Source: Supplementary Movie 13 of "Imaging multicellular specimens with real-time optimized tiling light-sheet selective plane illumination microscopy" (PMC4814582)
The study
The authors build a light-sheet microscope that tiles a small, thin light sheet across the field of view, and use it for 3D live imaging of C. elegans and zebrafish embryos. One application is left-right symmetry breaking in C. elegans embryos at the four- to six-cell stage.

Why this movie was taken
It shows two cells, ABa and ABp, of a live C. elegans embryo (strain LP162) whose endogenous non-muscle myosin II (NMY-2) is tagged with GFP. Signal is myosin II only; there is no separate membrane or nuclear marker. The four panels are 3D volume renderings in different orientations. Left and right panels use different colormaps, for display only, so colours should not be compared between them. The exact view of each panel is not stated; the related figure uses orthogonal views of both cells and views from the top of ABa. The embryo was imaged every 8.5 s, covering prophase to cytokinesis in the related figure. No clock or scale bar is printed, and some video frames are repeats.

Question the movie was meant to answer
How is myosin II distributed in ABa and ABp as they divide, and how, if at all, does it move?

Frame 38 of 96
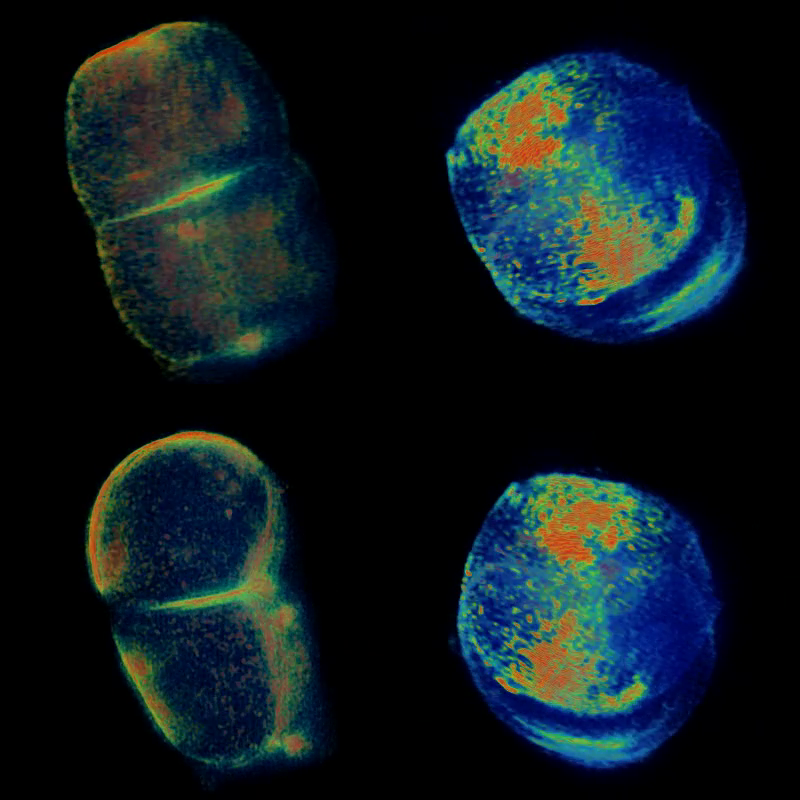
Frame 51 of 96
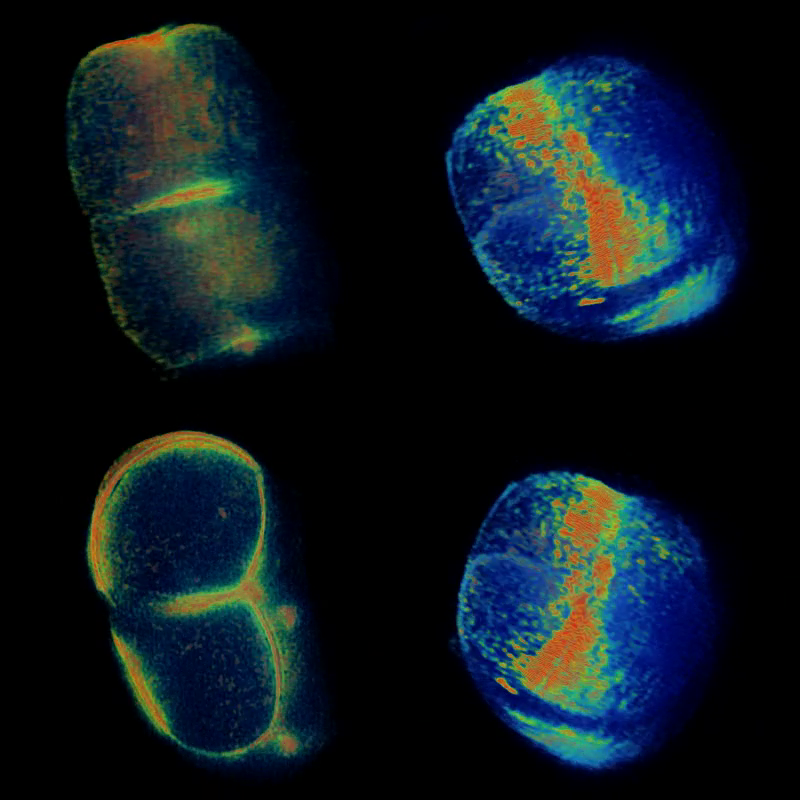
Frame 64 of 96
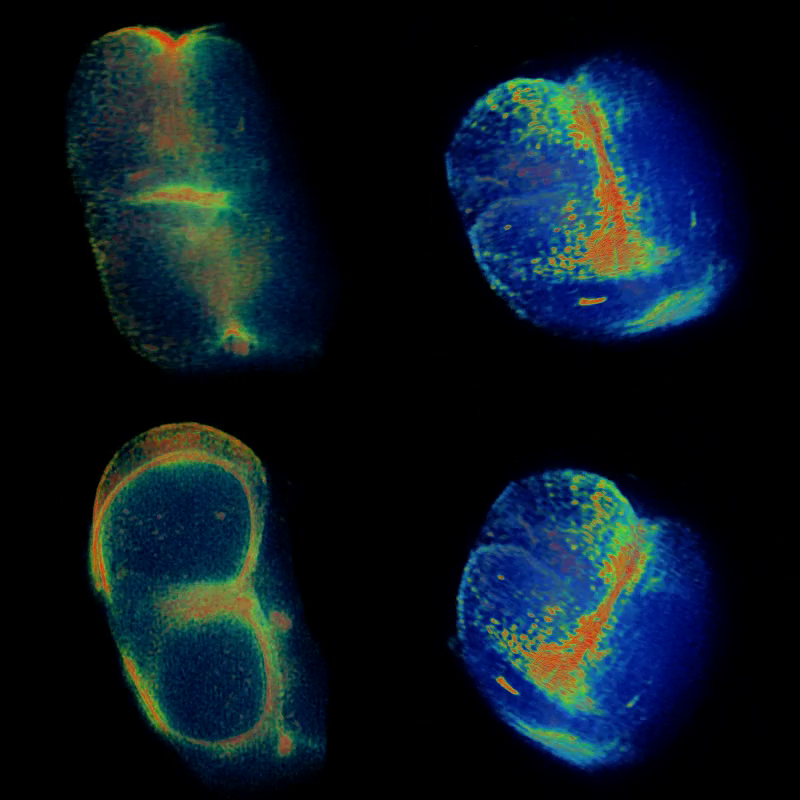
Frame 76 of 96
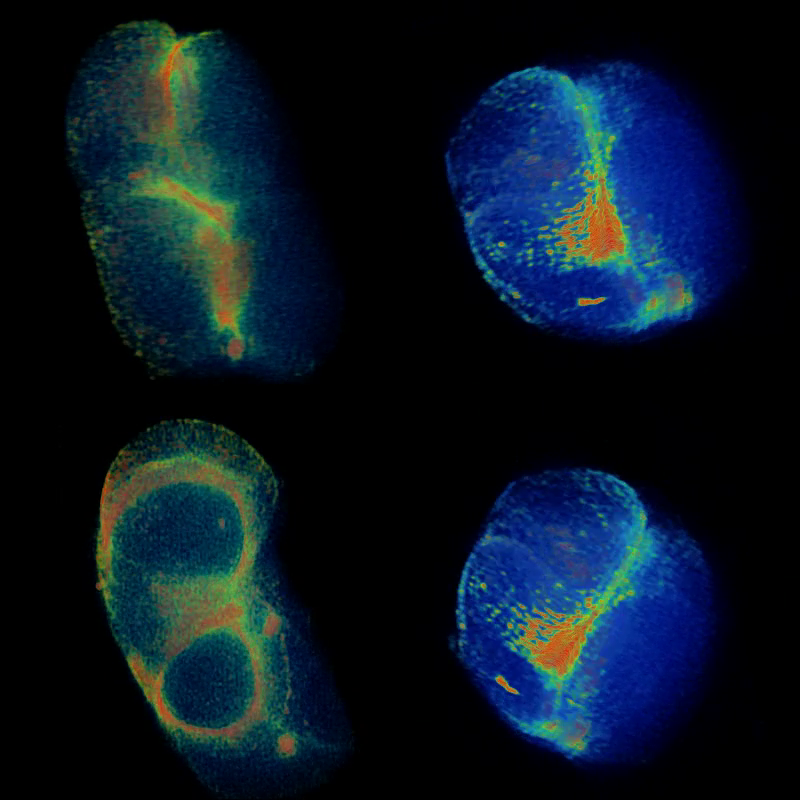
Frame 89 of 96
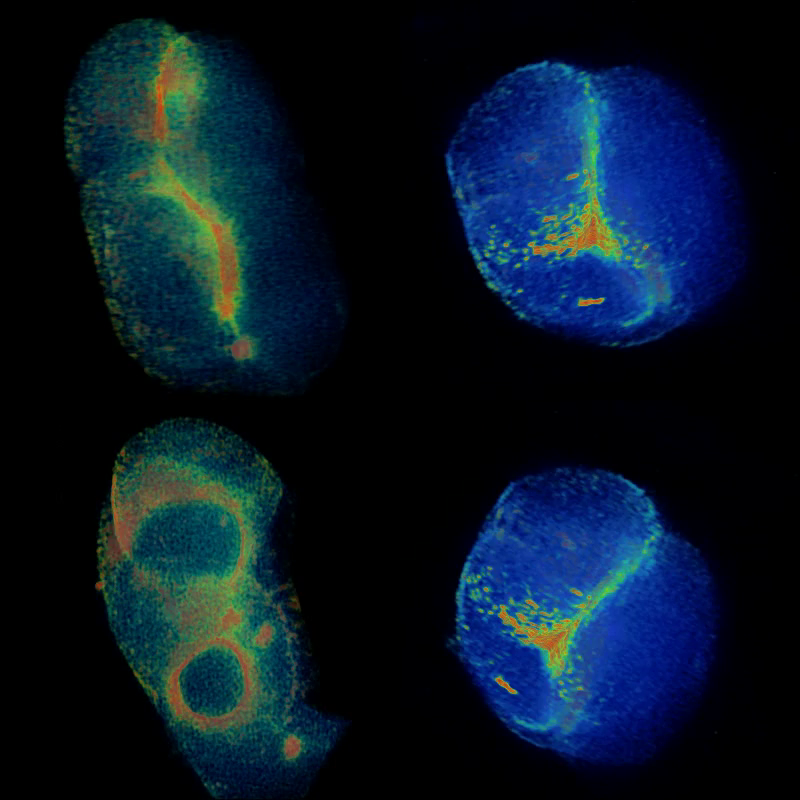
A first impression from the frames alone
Opposed cortical flow along the band begins before most of the division-plane tilt and fades before the tilt ends. Seen: foci on the two flanks slide in opposite directions along the band while band and contact have turned little. Most of the turning follows, and the contact is still turning after about frame 74, when the opposed motion has faded. Established: chiral counter-rotating flow is known in dividing AB cells. Inference: early flow could start the skew, with furrowing and cell packing finishing it. A two-phase tilt is less obvious than a simple flow-drives-tilt account.

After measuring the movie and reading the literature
Opposed myosin flow leads the division tilt
In the one worm embryo filmed, myosin on the two halves of a dividing cell slides in opposite directions roughly half a minute before most of the division plane's turn, but it is not shown that the sliding stops before the turning does, or that it causes it.

Two limits come first. Only one dividing ABa cell with labelled myosin is available, and the tests of cause (spindle poles with flow in the same embryo, raw-volume velocimetry, acute myosin inactivation) cannot be run on these renderings.

As ABa divides, myosin gathers into a band at the future cleavage plane and the arrangement skews, helping set left and right. The first reader proposed that opposed cortical flow beside the band starts before most of this skew and fades before it ends.

The early start holds in 1 of 1 cells. With repeated frames removed, left-flank foci move up the band and right-flank foci down. The difference is about 1 pixel per volume at first, 2-3 by frames 24-37, 5 at frame 41 and 7-8 by frames 50-60, while the contact has turned only from -19 to -15 degrees by frame 41 and to -5 by frame 60. A second movie of the same embryo shows the same opposition. Frozen and sheared controls behaved. Depending on the analysis, the contact turn lags summed flow by 25-40 s. Rates show no sharp lag. In another embryo, without a myosin marker, chromosomes stay level for the first half-minute of anaphase before tilting; that supports only the late tilt.

The early end is unresolved. In the main view flow is strong at frame 75 and drops at 78-85 as the foci vanish. In the second movie it is weaker by about frames 72-75 and near zero by 78, which favours the reader, but with a fixed axis and lower precision. The late contact angle follows a bent junction including new daughter contacts. Rigid turning explains little of the motion at frames 41-56 but could explain all of it at frames 63-66.

Two phases are not required: flow is a rate and tilt its accumulated result, so flow should lead. Neither account is proved, and cause is untested.

The source paper already names this counter flow, draws opposed arrows before the band turns and proposes that its torque rotates the daughters; Fig. 3 and Supplementary Fig. 17 add no flow data. The nearest paper, PMC4269833, measured this flow and skew in ABa and changed both by RNAi; PMC7394549 extended it, with time courses for AB. Ring-driven rotation of AB is also published. What is left is a modest timing measurement from one cell.

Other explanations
(1) Two phases, flow starting the tilt and furrowing/packing finishing it: about 0.15. For: turning continues after measurable flow (contact about +16 deg, band about +7-9 deg after frame 85); s9 fade near main frames 72-78; rotation-corrected flow near zero at frames 63-66. Against: corrected flow is 2.7 again at frame 69; foci vanish late; the late contact angle follows a bent junction that includes new daughter contacts.

(2) Ring-driven or rigid whole-cell rotation read as opposed motion: about 0.10. For: the synthetic rigid turn reads as opposed; frames 63-66 fully explained; ring-driven rotation concomitant with ring ingression is published for AB. Against: flow is strong at frames 41-56 while the band turns only a few degrees.

(3) Rendering, focus or repeat artefact: about 0.03. Against: repeats removed, three panels in two movies agree, frozen control 0. Late fading remains vulnerable.

(4) Earlier drift starting the turn: about 0.02. At frames 2-19 the left flank moves up 0.4-2.8 px/volume and the right 0-1.6, mostly one-sided, while contact and band do not measurably turn.

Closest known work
Nearest: PMC4269833 (opened in passages). Chiral counter-rotating flow in ABa, v_c -5.2 um/min, with a ~20 deg clockwise skew; ect-2 and rga-3 RNAi change both. Same cell, flow and outcome. Differs: no flow-to-tilt lag in the passages read.

PMC7394549 (opened in passages): ABa v_c -3.46 um/min, ABa skew 27.6 deg; for AB, flow time courses around 10% furrow ingression, skew time courses from anaphase B, flow sets skew rate, lab and co-rotating frames separated. Differs: time courses are for AB; for faster imaging either skew or flow was imaged per embryo. I read legends, not the curves.

PMC11194556 (opened in passages): ring-driven whole-cell rotation of AB, concomitant with ring ingression. Differs: cell and plane.

PMC6803361 (opened in passages): rotational flow in the compressed zygote. Differs: cell.

The 2010 four-cell chirality paper was not found by the search. Left as new: only the order and a 25-40 s lag in one ABa cell.

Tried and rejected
Contact fit by column maxima jumped between contact segments late; replaced by an oriented-line fit, which misfits frame 24 (replaced by its neighbours' value) and dips at frame 88. Line fit of the band scattered 35-72 deg before frame 60. First interval estimate failed on missing values, rerun in a check. Flank strips were hard to read by eye. The rigid-rotation fit to the flow is confounded because counterflow itself looks like rotation; I used the separately read band turn, which is noisy. The s9 band angle is unusable after about frame 217 and its smaller scale lowers precision. ABp flow not measured.

